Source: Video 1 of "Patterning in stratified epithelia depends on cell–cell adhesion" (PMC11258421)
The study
The authors grow sheets of HaCaT cells, an immortalised human keratinocyte line, and ask what controls how the cells are arranged in space. They vary the culture medium, test the role of cell–cell adhesion and look at cell proliferation and differentiation.

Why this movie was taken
It is part of the basic description of the cultures, filmed with no medium change during the recording. The cells are in high-calcium medium with 10% serum, at 37°C and 5% CO2. It is a single-panel phase contrast movie with no fluorescent marker; grey levels show cell outlines and texture only. The printed clock is in hours and minutes and runs from 00:00 to 71:45. The frame count suggests about 15 min between distinct frames, with some frames repeated; this interval is inferred, not stated. The delay between seeding and the first frame is not given in the text available. No scale bar is visible in the frames shown.

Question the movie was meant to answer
How do the cells move, and how are they distributed across the field, over about three days without fresh medium?

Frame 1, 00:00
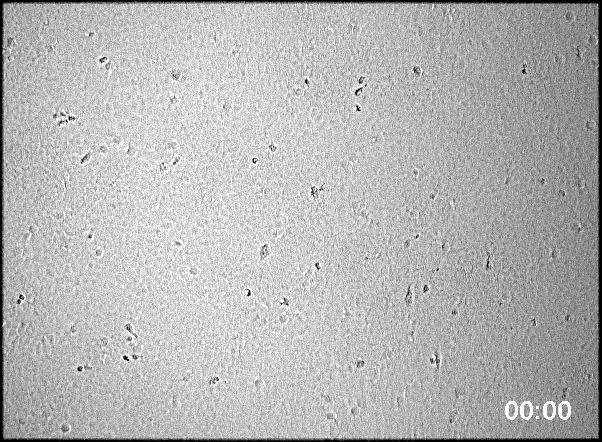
HaCaT keratinocytes grow as an adherent sheet, and each cell balances grip on the substrate, through integrins, against grip on its neighbours. In other keratinocyte cultures, high calcium lets E-cadherin junctions and desmosomes form. These couple the cells' actomyosin, so pulling or crawling by one cell moves those around it. Serum supplies growth factors that support division and motility. With no medium change, the cells will probably deplete nutrients and growth factors and accumulate their own secreted products. The movie asks whether, over three days, they stay evenly spread or sort into crowded and sparse regions.

At the start, the population shows no large-scale pattern: neither dense clusters nor cell-free gaps stand out, and the fine texture is similar across the field. Most cell borders cannot be resolved. I favour a flat, well-spread layer, because thin cells in close contact give little phase contrast, but this frame alone cannot exclude sparser coverage. The scattered small dark bodies, single or in twos and small groups, are probably dead cells or fragments lying on the layer. The faint round outlines may be rounded cells, either loosely attached or in mitosis. Movement, division and junction strength cannot be judged yet; later frames must show whether the dark bodies are carried by living cells beneath them.

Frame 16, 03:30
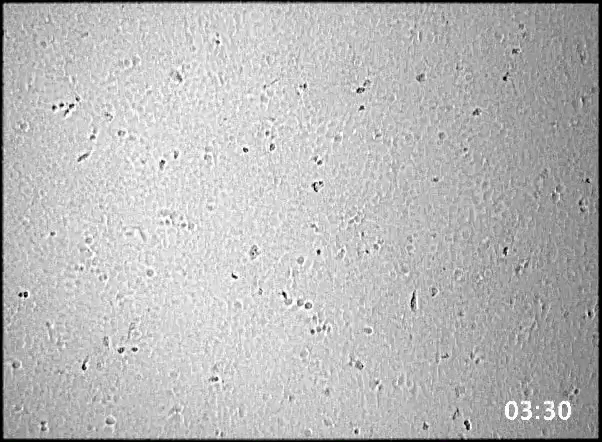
The keratinocyte layer is moving slowly and locally while some of its cells divide, with no sign yet of sorting into crowded and sparse regions. Many dark bodies can be followed for the whole 3.5 hours. They typically shift by about one of their own widths, few by more than two, and in differing directions, so stage drift alone cannot explain it. They are probably dead cells or fragments stuck to living cells and carried by them, though loose debris could also shift with the medium.

More rounded cells become visible from about 01:45, some in small groups. In the group left of centre, several round up together, and from 02:30 to 02:45 they split into close pairs that fade back into the layer by about 04:00. This is the sequence expected of mitotic rounding, division and re-spreading. A short chain below the centre is still rounded at 03:30. Clearer imaging after the first frames probably exaggerates the increase, and some rounded bodies may still be loose or dying. The fine mottling, now easier to see and without gaps, modestly favours continuous coverage.

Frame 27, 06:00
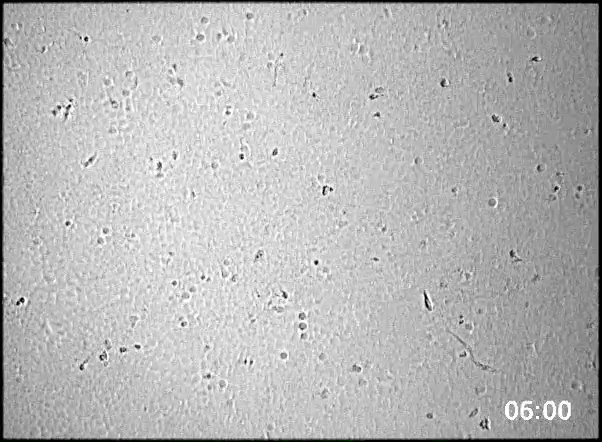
The keratinocyte layer now seems to be moving in patches. Around and beyond the dark spindle-shaped body, many persistent dark bodies shift the same way by up to about three of their widths, while those on the opposite side barely move. Neighbours travelling together, at different rates across the field, fit bodies riding on a coupled sheet better than stage drift or free-floating debris. Junctions that transmit pulling between crawling cells probably underlie this, but the movie does not show force or adhesion. The cells between the two regions must spread, rearrange or divide to stay continuous; no gap opens.

Division is part of this turnover. In the chain below the centre, rounded cells split into pairs at about 04:00 and most have flattened by 04:30; a different row of three rounded cells stands nearby at 06:00. Rounding, splitting and re-spreading within about an hour fits mitosis, although not every rounded body can be followed to two daughters. The long strand, partly visible at 05:15 and complete by 05:30, appears too abruptly for ordinary cell elongation and may be a settled fibre. Large-scale sorting is still absent.

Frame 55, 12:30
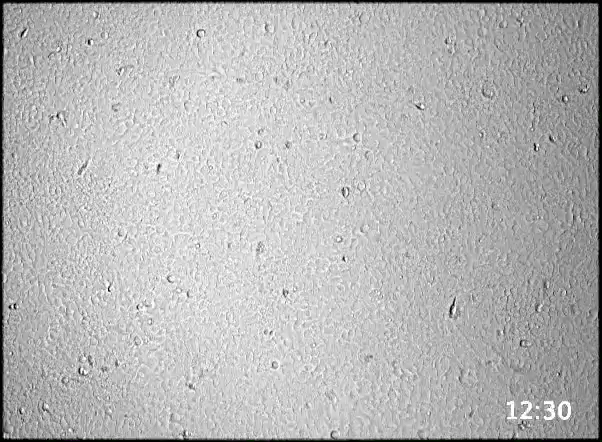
The keratinocytes are now moving as a large, slow collective flow that pulls the two halves of the sheet apart. Bodies on the half containing the spindle-shaped body move steadily outward by about six widths, farthest, up to ten, near the outer edge. On the opposite half those nearest the top stay almost put, but many others, especially toward the bottom, shift one to four widths the other way. Sustained for 6.5 hours, this strongly favours transport by coupled cells over random settling or whole-field drift. The sheet lengthens along this axis by close to 2% per hour, with little change across it, yet no gap opens. Cells between probably flatten, rearrange or divide to fill the area.

Division is visible. In a rounded pair on the spindle-side half, one cell shows a bar-like plate at 08:00, is two daughters at 08:15 and has re-spread by 08:45; neighbours also split around then.

Small, closely packed outlines now appear almost everywhere, strengthening the case for confluence, though focus contributes. Many dark bodies fade or disappear, perhaps through detachment. Dense and sparse regions have not separated.

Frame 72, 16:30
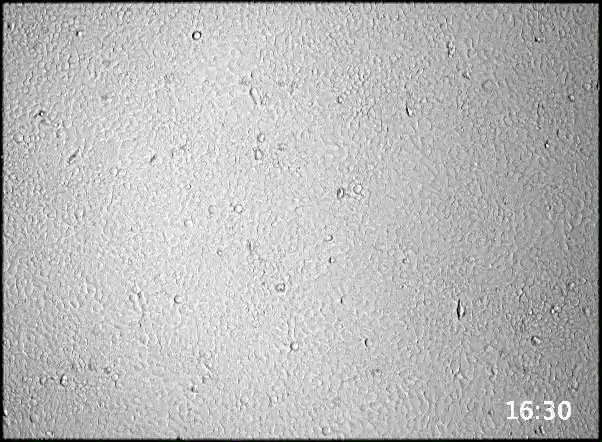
The keratinocyte sheet keeps flowing outward on both sides, and the opposite half now moves at least as far as the half with the spindle-shaped body. That body and those beyond it continue more slowly, about one to two widths toward their edge. On the opposite side bodies shift about two to three widths the other way, and one dark pair reaches the border and leaves by 15:45. The shifts differ in rate and angle, and stretch is still much stronger along one axis than across it, so neither stage drift nor a magnification change explains them.

The sheet is lengthening by a little over 1% per hour, slower than before, so central cells must cover more area or be replenished, yet no gap opens. Flattening, division and inflow from neighbouring cells could each contribute; the movie cannot show whether edge cells pull or central crowding pushes.

Fine rounded outlines alternate with smoother patches, a possible first hint of uneven packing, but focus alters this texture. Rounded bodies are fewer than in the first hours; one near the upper middle appears to split at about 13:15, so division continues.

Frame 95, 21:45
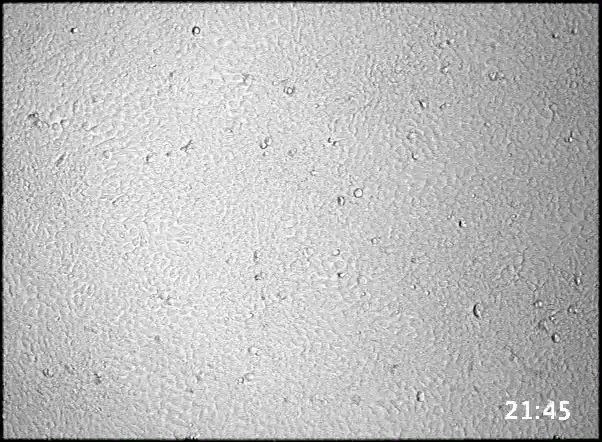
The keratinocyte sheet continues its slow outward flow while deforming unevenly, and the first crowded patch begins to show. Bodies beyond the spindle-shaped body move toward their edge by about two to three widths, and those on the opposite side by about one, the other way. Below the centre, a dark pair descends toward a lower body that drifts sideways and slightly upward, so tissue there shortens along one axis as it widens along the other. This local shape change needs little extra area, but the field as a whole still expands by about 5% in these five hours, so flattening or division must still make up the difference.

In the upper part of the field, small rounded cells gather from about 19:00 to 20:00 with elongated cells fanning out below them. The arrangement is faint and focus limits it, but it forms a common centre rather than a single shear direction, so local crowding is more likely than shear alone.

One body appears above the spindle-shaped one by 18:15, darkens and then hardly moves, perhaps an extruded dying cell or settled debris. Two rounded bodies persist throughout, longer than typical mitosis, favouring attached loose or dead cells. No gaps open.

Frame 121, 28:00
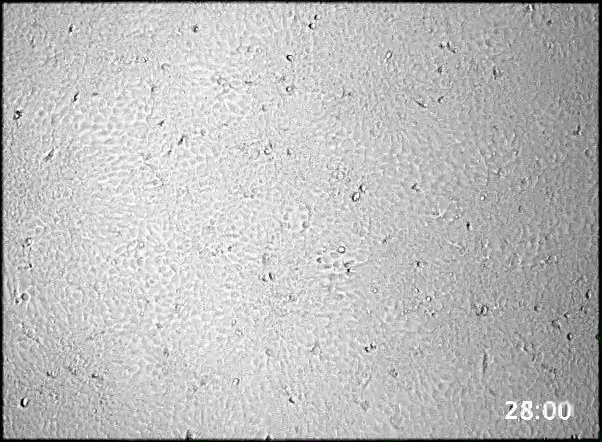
The keratinocyte sheet keeps flowing apart, but slowly, and neighbouring patches now differ in texture. Bodies beyond the spindle-shaped one move up to about two widths toward their margin in six hours, and those nearer the centre about one or less. Several on the opposite side move one to two widths the other way, while many others barely shift. This gradient still fits a coupled layer shearing and stretching gently, now at about 0.3 to 0.5% per hour.

From about 24:00, cells in the upper part of the half opposite the spindle-shaped body show distinct rounded or elongated outlines that persist to 28:00, while nearby texture stays fine. Smaller patches stand out near the centre, one around dark bodies. The fine-textured patch in the upper part also holds its position, still with elongated cells fanning out below it. Persistence suggests real differences in cell height or packing, though focus contributes and local density cannot be counted.

Of the two long-lived rounded bodies, one shrinks and darkens at about 25:45, perhaps as it dies; the other jumps two widths toward it after 27:00, much faster than the sheet, which supports loose attachment. More dark bodies are visible, possibly from continued cell death or sharper focus. No gap opens.

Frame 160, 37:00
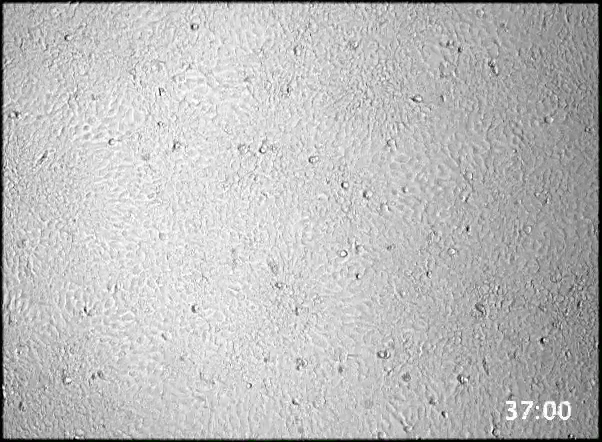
The keratinocyte sheet's outward flow has largely stalled, and the cells are more clearly unevenly arranged. In nine hours the spindle-shaped body and most others shift by about one body width, whereas earlier they moved steadily apart; stretch falls below about 0.2% per hour.

The upper patch remains where it was, now with a clear fan of elongated cells. Below the centre, elongated cells become aligned like spokes around a second finely textured spot, most clearly from 35:30 to 37:00. Another compact patch appears low on the half containing the spindle-shaped body, toward its edge. These may be early crowded foci with stretched neighbours, produced by local contraction, inward crawling or division; focus still affects the texture, and cell density cannot be counted.

Inward flow is at most weak. One body moves one to two widths toward the spot below the centre, while the dark pair and the body below it keep nearly the same separation. Across the compact patches, motion of the cell texture suggests only a few percent of convergence in area. The patch of rounded outlines near the centre fades by about 34:00, so it was not a stable domain. No gap opens.

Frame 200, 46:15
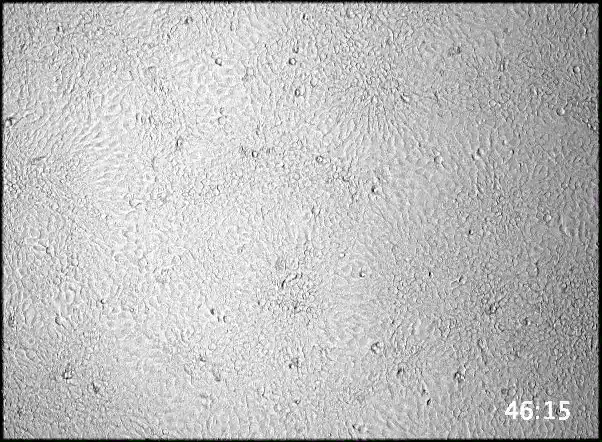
The keratinocytes are now arranged around a few stationary foci, so the crowded centres suspected at 37:00 look like real domains. Below the centre, the compact patch becomes a knot of small, strongly outlined cells. In the upper part, and near the margin on the half opposite the spindle-shaped body, long cells radiate from fine-textured patches. These patterns keep their positions for about nine hours through changes in focus, so focus alone cannot explain them.

Cells are drawn slightly toward foci. One body beside the lower focus moves about three widths toward it, and another about one width, while most others move less than one. Cell texture around the foci converges by roughly 5% in area over nine hours, with no matching change in the field as a whole. Contraction at the centre or inward crawling of neighbours could produce this.

Division continues too: some rounded cells split and re-spread, but those that can be followed are not concentrated in the foci. Paler, larger-looking cells lie between foci, suggesting uneven packing without cell-free gaps; the smooth blocks at 44:45 are probably compression. Several dark bodies vanish, perhaps by detachment.

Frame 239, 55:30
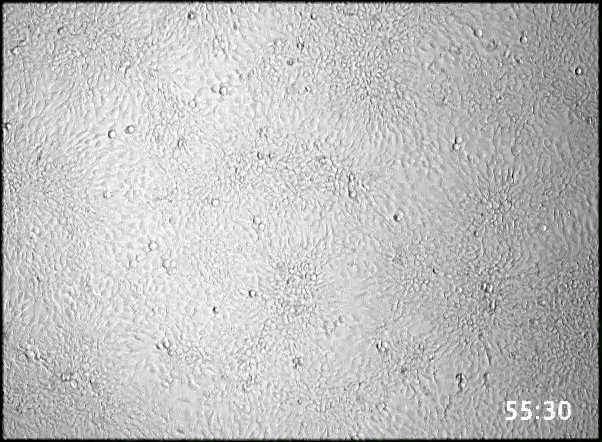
The keratinocytes are consolidating into a multi-centre pattern: existing crowded foci persist while others become distinct. Below the centre, the knot is now a broader cluster of small, rounded cells encircled by elongated neighbours. The upper focus and the one near the margin opposite the spindle-shaped body keep their positions. On the spindle-side half, compact patches with radiating cells are clear by 55:30, and cells across the centre form an irregular dense band. Focus changes weaken the foci around 48:00 to 50:45, so exact growth rates are uncertain.

Inward transport is slow and local. One body between the central band and the lower foci travels about three widths toward a developing patch, whereas most others move about half a width. Cell texture around the foci still converges by about 5% in area. Slow inward crawling or contraction therefore helps build the foci; an attractant secreted into the unchanged medium is only a guess. Larger, paler cells continue to bridge the foci without gaps, as expected if junctions hold.

Three neighbouring cells that are rounded at 50:45 divide almost together, each becoming a pair by 51:30 and then re-spreading. They lie in a pale area, so cells between foci are still cycling.

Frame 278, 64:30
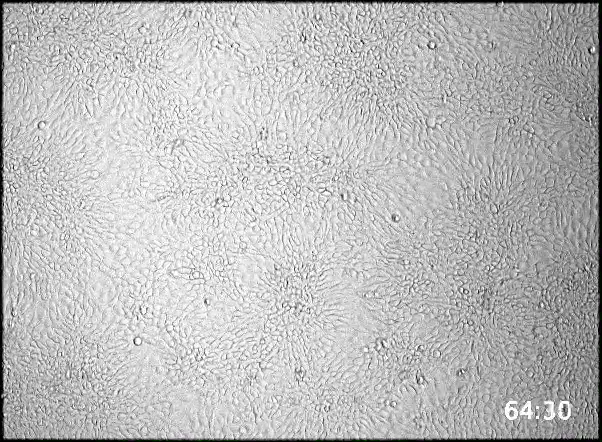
The keratinocytes are extending the multi-centre pattern rather than merging it into one mass. The central band, the lower knot and the foci in the upper part and along both margins keep their places, while small-celled patches below and to the left of the centre become clearer from about 60:15. Elongated cells now fan out around most foci, and some arrays run from one toward the next. Sharper focus from 61:30 probably exaggerates this, but the fixed positions and directional cell shapes support real organisation.

Fast inward streaming is not evident. Bodies beside the central band and between foci stay within about a width, while one left of the lower knot shifts one to two widths away from it, toward a newer patch. Slow local rearrangement, contraction or division could still build crowding; competing pulls from neighbouring foci, passed through junctions, might stretch the intervening cells. Paler cells still bridge the domains without clear gaps.

Fewer dark or rounded bodies remain, perhaps through detachment or re-spreading, so visible debris is not a running measure of death.

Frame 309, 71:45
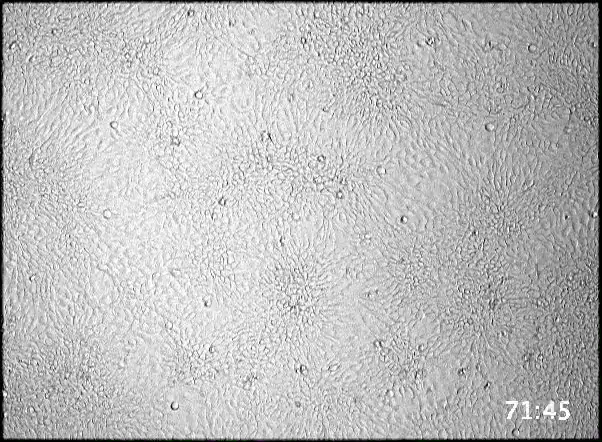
The keratinocytes hold their multi-centre pattern to the end, with almost no net transport. The lower knot and the foci on the spindle-side half stay in place, still ringed by elongated cells, and most persistent bodies shift by well under a width. The central band looks narrower and more arc-shaped from about 69:30, while the fans around the upper focus and one low on the opposite half become less distinct; local tightening and loosening could explain this, though softer focus also contributes.

Cell division has not stopped. Four rounded cells gather above and left of the central band by 66:30; at least two split between 67:00 and 67:30 and their daughters re-spread, but one stays rounded from 65:30 to the end. That survivor outlasts typical mitosis, favouring an arrested, loose or dying cell.

Over three days, an apparently even sheet flowed apart, slowed and sorted into crowded foci bridged by larger-looking cells, without clear gaps; the first focus was already forming while the sheet was still stretching. Unrefreshed medium did not prevent this, but the movie cannot show whether depletion, secreted factors, adhesion or division caused it.

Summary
HaCaT keratinocytes form an adherent sheet in which each cell balances grip on the substrate against grip on its neighbours. In high calcium, E-cadherin junctions and desmosomes known from other keratinocyte work probably transmit pulling between cells. At 00:00 the layer shows no large-scale pattern, and in the first hours rounded cells divide and re-spread. From about 04:00 the spindle-side half flows toward its edge, and between 06:00 and 12:30 much of the opposite half moves the other way; the sheet stretches by up to 2% per hour along one axis, roughly a quarter in all, without gaps. Close-packed outlines by 12:30 make confluence likely. The stretch fades through 28:00 and has stalled by 37:00. A first crowded patch with radiating cells appears in the upper part at about 20:00, during the flow, and a second below the centre by 37:00. By 46:15 several fixed foci of small cells are ringed by elongated neighbours. More become distinct by 55:30 to 64:30, and the pattern persists to 71:45, bridged by larger-looking cells. Tissue around foci converges by about 5% in area per nine hours between 37:00 and 55:30, and cells still divide between them, as at 51:15. Whether contraction or crawling drives the convergence is not shown.

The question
The movie answers most of this. The distribution is fairly clear: a sheet without visible domains (00:00, 12:30) becomes a confluent layer with several crowded foci and sparser areas between them (46:15, 71:45). Texture depends on focus and cells were not counted, but fixed positions and radial alignment make the change convincing. Movement has two phases: fast, field-wide stretching from about 04:00 to 28:00, then slow local convergence while most cells shift by less than a body width. This movie alone cannot show that unrefreshed medium caused the sorting. Companion movies from the same study help: after medium replenishment, crowded foci disperse toward an even layer within about 9 to 14 hours and crowded regions are visible again by about 38 hours, and fresh medium without serum leaves the pattern in place at 13:45 when the serum culture has evened out. So loss of a serum-dependent effect is a plausible trigger, though depletion and secreted products are not separated.

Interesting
First, the sheet's slowing overlaps with sorting. The upper focus forms while the sheet is still stretching, but most foci appear after it stalls. Falling motility may let local contraction win over mixing. The order is fairly secure, but the causal link is speculative. Nuclear tracking with velocity and density maps would test it, alongside adding serum at about 28:00.

Second, elongated cells radiate from foci like spokes (46:15, 71:45) and the tissue there converges slightly, suggesting that foci are contractile centres. Alignment and weak convergence are supported, but tension is a guess, and crawling toward a cue could look similar. Traction microscopy, laser cuts between foci, and myosin or E-cadherin inhibition would separate these ideas.

Third, foci multiply without merging and seem to lie roughly ten or more cell widths apart, while late divisions that can be followed often lie in the paler areas between them. Rounded cells are easier to see there, so this bias needs testing. If it holds, crowding would come from movement more than local proliferation. EdU labelling mapped against density, and density autocorrelation across many wider fields at different seeding densities, would test both the division pattern and the spacing.

